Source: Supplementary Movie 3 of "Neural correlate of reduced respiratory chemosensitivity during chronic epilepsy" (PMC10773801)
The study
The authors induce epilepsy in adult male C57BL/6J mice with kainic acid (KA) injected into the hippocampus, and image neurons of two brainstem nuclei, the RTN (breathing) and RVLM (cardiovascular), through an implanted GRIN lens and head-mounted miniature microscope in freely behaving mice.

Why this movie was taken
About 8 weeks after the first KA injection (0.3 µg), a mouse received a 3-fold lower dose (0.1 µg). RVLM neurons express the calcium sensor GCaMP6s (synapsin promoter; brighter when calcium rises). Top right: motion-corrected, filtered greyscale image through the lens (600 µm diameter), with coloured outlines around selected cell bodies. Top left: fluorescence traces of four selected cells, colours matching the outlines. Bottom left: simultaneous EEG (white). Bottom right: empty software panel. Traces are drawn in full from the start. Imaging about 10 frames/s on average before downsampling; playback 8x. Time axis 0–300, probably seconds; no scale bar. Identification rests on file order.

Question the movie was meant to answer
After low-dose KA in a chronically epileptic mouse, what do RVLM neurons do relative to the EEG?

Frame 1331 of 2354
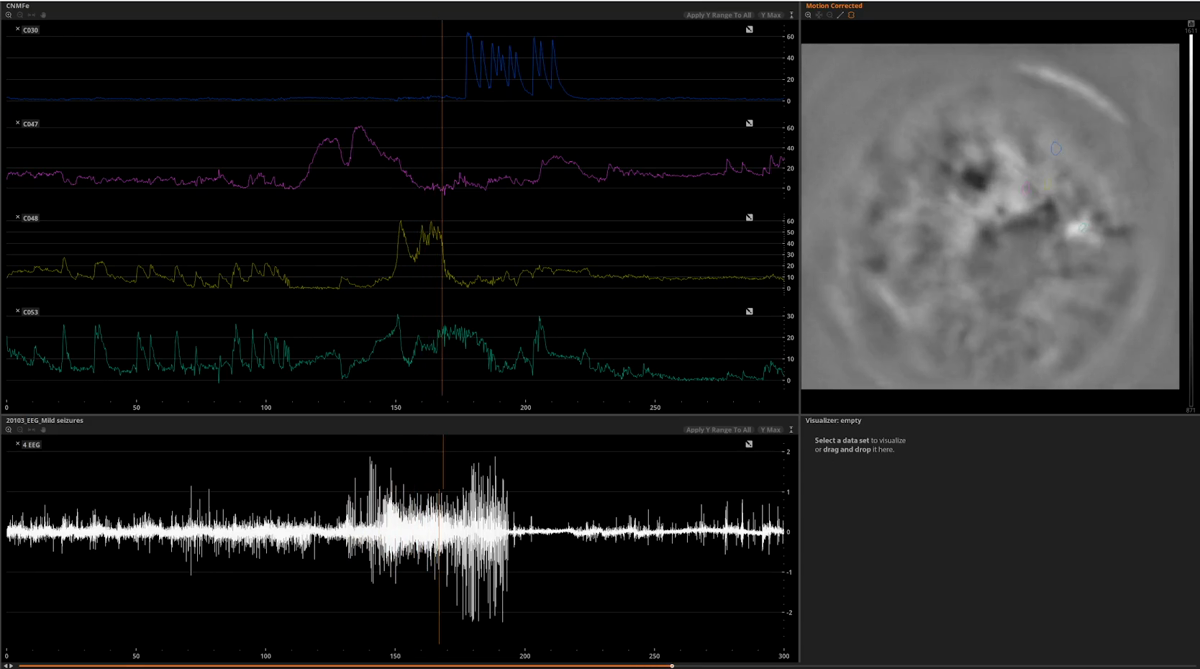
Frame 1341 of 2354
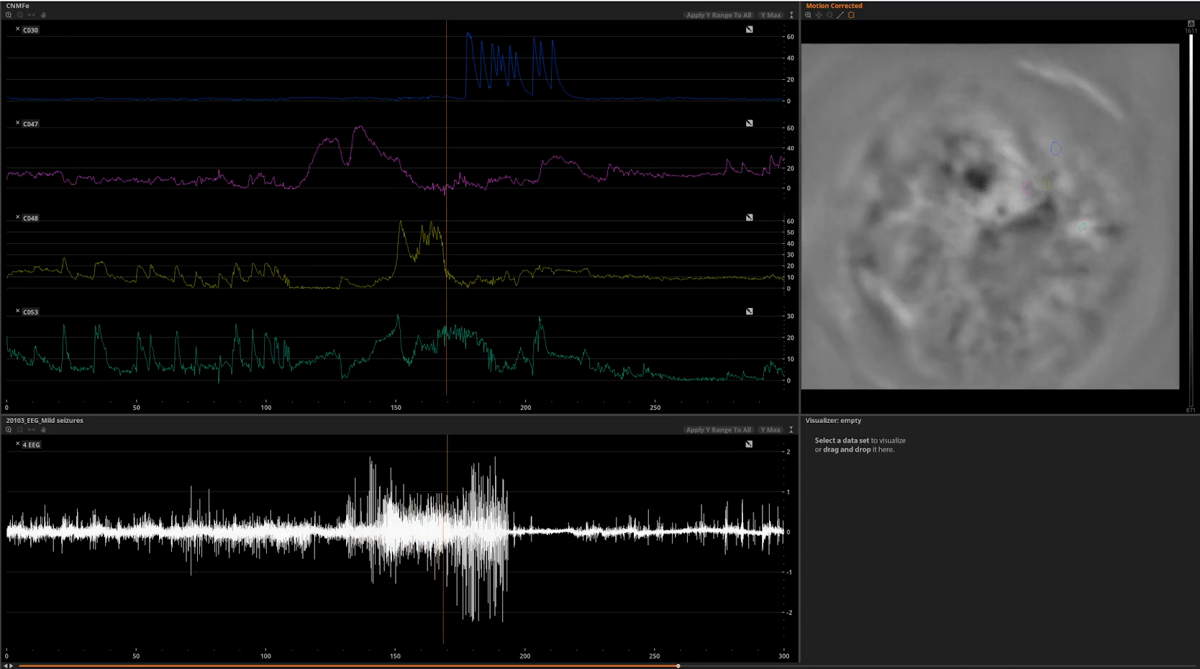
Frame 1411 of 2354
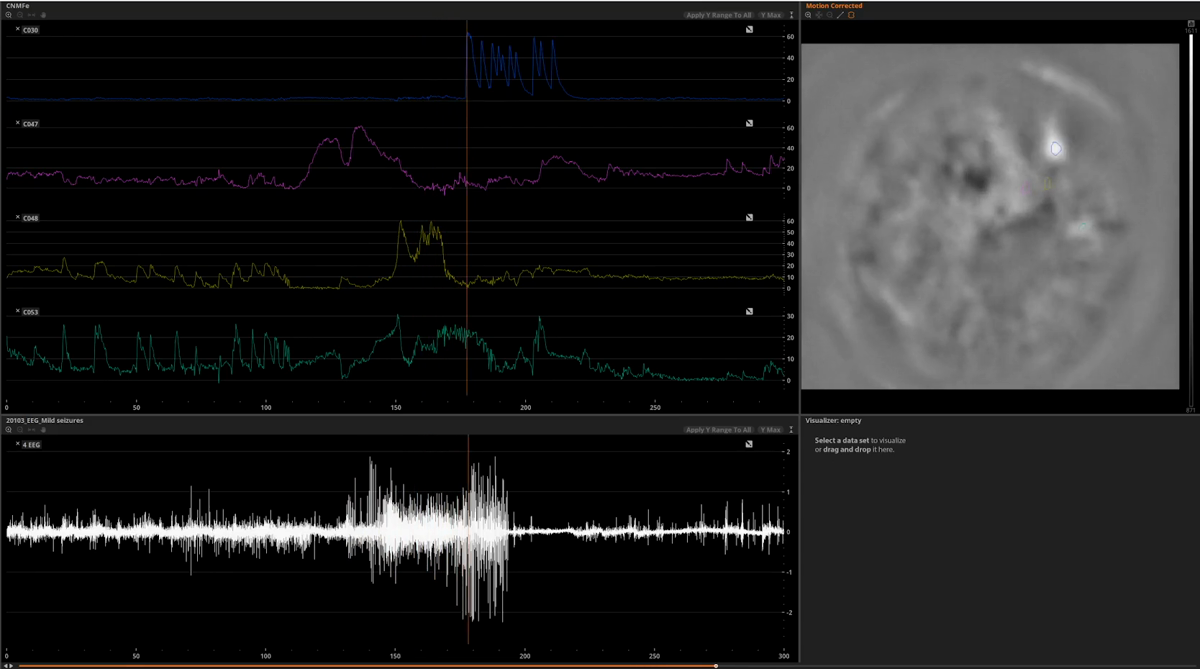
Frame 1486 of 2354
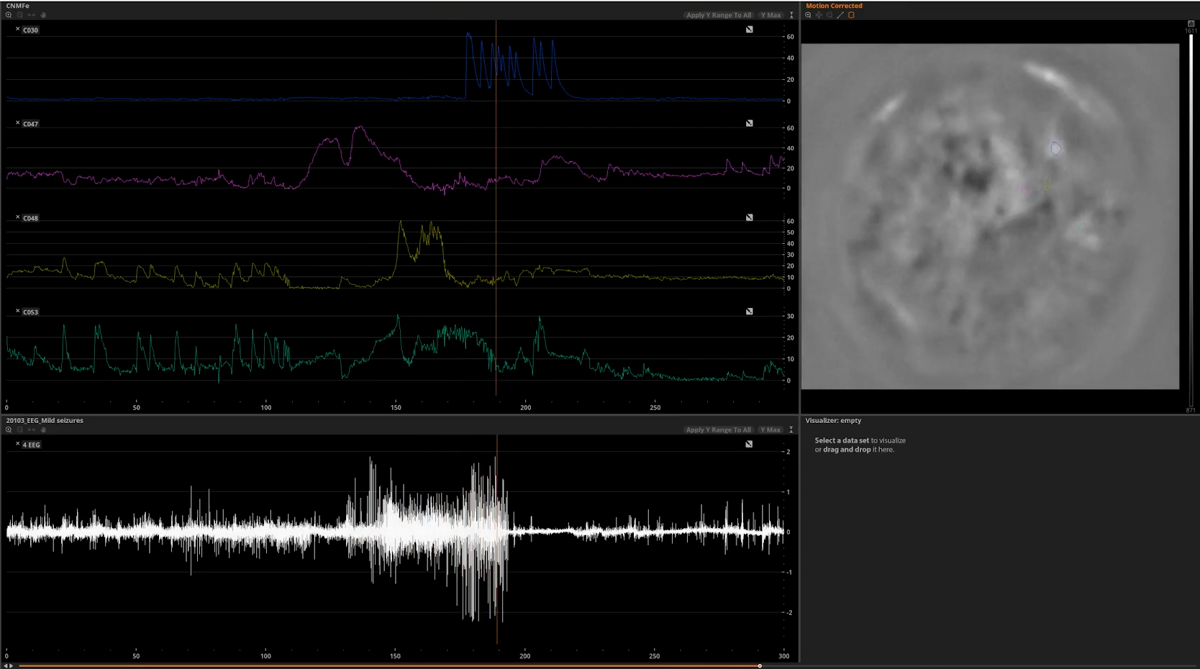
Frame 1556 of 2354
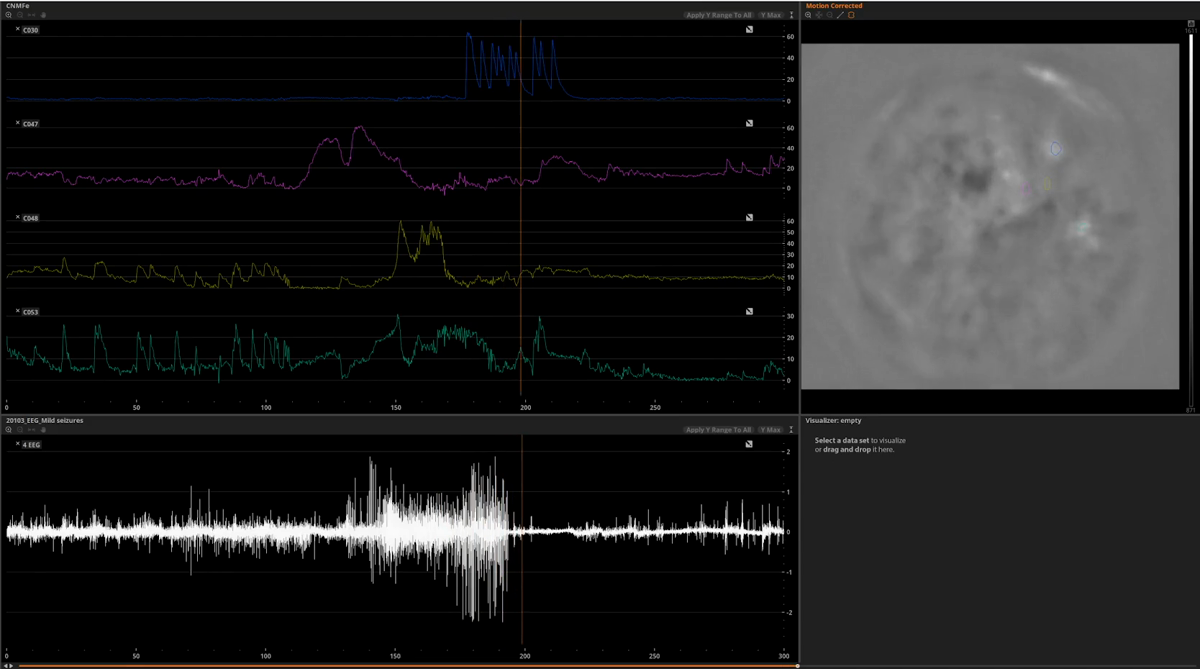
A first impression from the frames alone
A silent neuron ignites late and keeps bursting about 17 s after the EEG discharge stops. Seen: C030 is flat for about 177 s, then jumps within about 1 s, shortly after very large EEG deflections begin. It brightens in place with little change elsewhere. Its burst series runs straight through the EEG stop near 193 s, with peaks near 194 and 197 and again at 204, 206 and 210.5 s, when the EEG is almost flat. The link to the EEG is therefore asymmetric: entry matches an EEG transition, but exit does not. Inference: once recruited, the cell may be driven by persistent deep seizure activity, local brainstem bursting, or a blood-gas or pressure reflex. Continued activity in a cardiovascular nucleus during cortical silence would matter for postictal autonomic risk.

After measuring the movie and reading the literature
Brainstem neuron keeps bursting after the seizure ends
In one seizure in one mouse, a brainstem cell that had been silent for three minutes switched on late and started four more bursts in the 17 seconds after the brain-surface recording went nearly flat; why it did so cannot be told from the movie.

The RVLM sets sympathetic tone, so a cell there that stays active when the cortex falls silent would bear on postictal autonomic risk. What cannot be tested must come first: no deep field potential, breathing, oxygen, pressure or behaviour record accompanies this movie, the cell type is unknown, and it is one cell in one seizure (1 of 4 traces shown, 1 of 10 in Figure 2D). The cause is therefore open.

The observation itself is sound. C030 is flat for 176 s, jumps within about 0.4 s at 177 s and has its last peak at 210.5 s. One soma and its process brighten in place and go dark between bursts, with image shift of 1.1 px or less. The EEG collapses at 193.5 s to below its preictal level. Four rises start after that, too sharp for an indicator tail with a decay time of 2.5 s. A clock offset is disfavoured: 4 of 9 late EEG spikes match C047 and 4 of 9 match C053, and a lag scan peaks at zero, though modestly.

Is the late activity tied to the EEG? Two small residual EEG spikes coincide with two of the four late rises, but the match weakens to p 0.12-0.21 when more deflections are counted, and C030 answers none of 18 EEG spikes before or after the seizure. So it is suggestive only. Seizure recruitment with hidden or local excitation is my preferred reading (about 50%), ahead of reflex drive (25%), movement- or arousal-linked activity (15%) and a pathological cell (10%).

A parallel exists in another nucleus. In Movie 4 (RTN) C241 is nearly silent until the EEG seizure, then starts 11 bursts, 9 after the EEG seizure ends, until the record stops. C199 copies it and may not be independent. None of 8 traces in the status-epilepticus movies does this, but their time resolution is poor; none of the 10 traces in Figure 2A-B does either.

The paper already shows it: Figure 2D prints C030 over the EEG, Figure 2C prints the RTN cells, and the text says activity is aberrant 'during and immediately after a seizure' and following it. Supplementary Figures 3 and 4 could not be opened. The nearest other work opened, PMC9490431, shows hindbrain-driven seizure behaviour without forebrain discharge, not single cells. What remains new is small: the per-cell timing and the C030-C241 comparison.

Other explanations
(a) Reflex drive from apnoea, gasps, blood gas or pressure, about 25%: timing is compatible; nothing recorded tests it.
(b) Movement- or arousal-linked neural activity, about 15%: jerks could give both EEG spikes and cell activity; no behaviour video. As a pure imaging artefact it is rejected (shift 1.1 px or less, bright cell comes and goes in place).
(c) Stressed or pathological cell with stereotyped calcium events, about 10%: the regular 32-50 s plateaus of C241 in Movie 4 keep this open.
(d) CNMF-E leak, focus change or indicator decay: rejected. A clock offset of about 17 s is disfavoured by the lag scan but not excluded.

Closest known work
Nearest: PMC10773801 (opened; the source). Same trace and the same general claim of activity during and after seizures. Left over: only the per-cell timing (four rises after EEG stop) and the comparison with C241.
PMC9490431 (opened): silencing forebrain neurons nearly abolishes cortical epileptiform activity near the tonic phase, yet tonic phase and apnoea persist; same idea of hindbrain activity without forebrain EEG, but no single cells.
PMC10465499 (opened): intrahippocampal kainate with preBötzinger field and oxygen recording; no RVLM cells.
PMC9218562 (opened): NTS gamma suppression after kainate, anaesthetised; opposite direction, no single cells.
PMC10939444 (opened): dorsal raphe activation and seizure mortality.
PMC11335647 (opened): vagus nerve activity in kainate seizures.
PMC9853197 (opened; review): brainstem spreading depolarisation; no matching single-cell finding in the passages returned.

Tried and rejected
Motion into view, display saturation, neighbour leak and decay tail. EEG-spike drive of C030: not supported beyond 2 of 4 late rises, 0 of 18 elsewhere; my earlier p of 0.023 used two hand-picked spikes and does not survive adding deflections. In Movie 4, among the largest EEG columns after 523 s only the one at 861 s falls at a burst onset, 1 of 9. SE movies as controls: too coarse and noisy. Repeated frames: adjacent kept frames are often identical, so onsets come from the drawn trace. The burst-centroid measurement was contaminated by residual light and is not used.

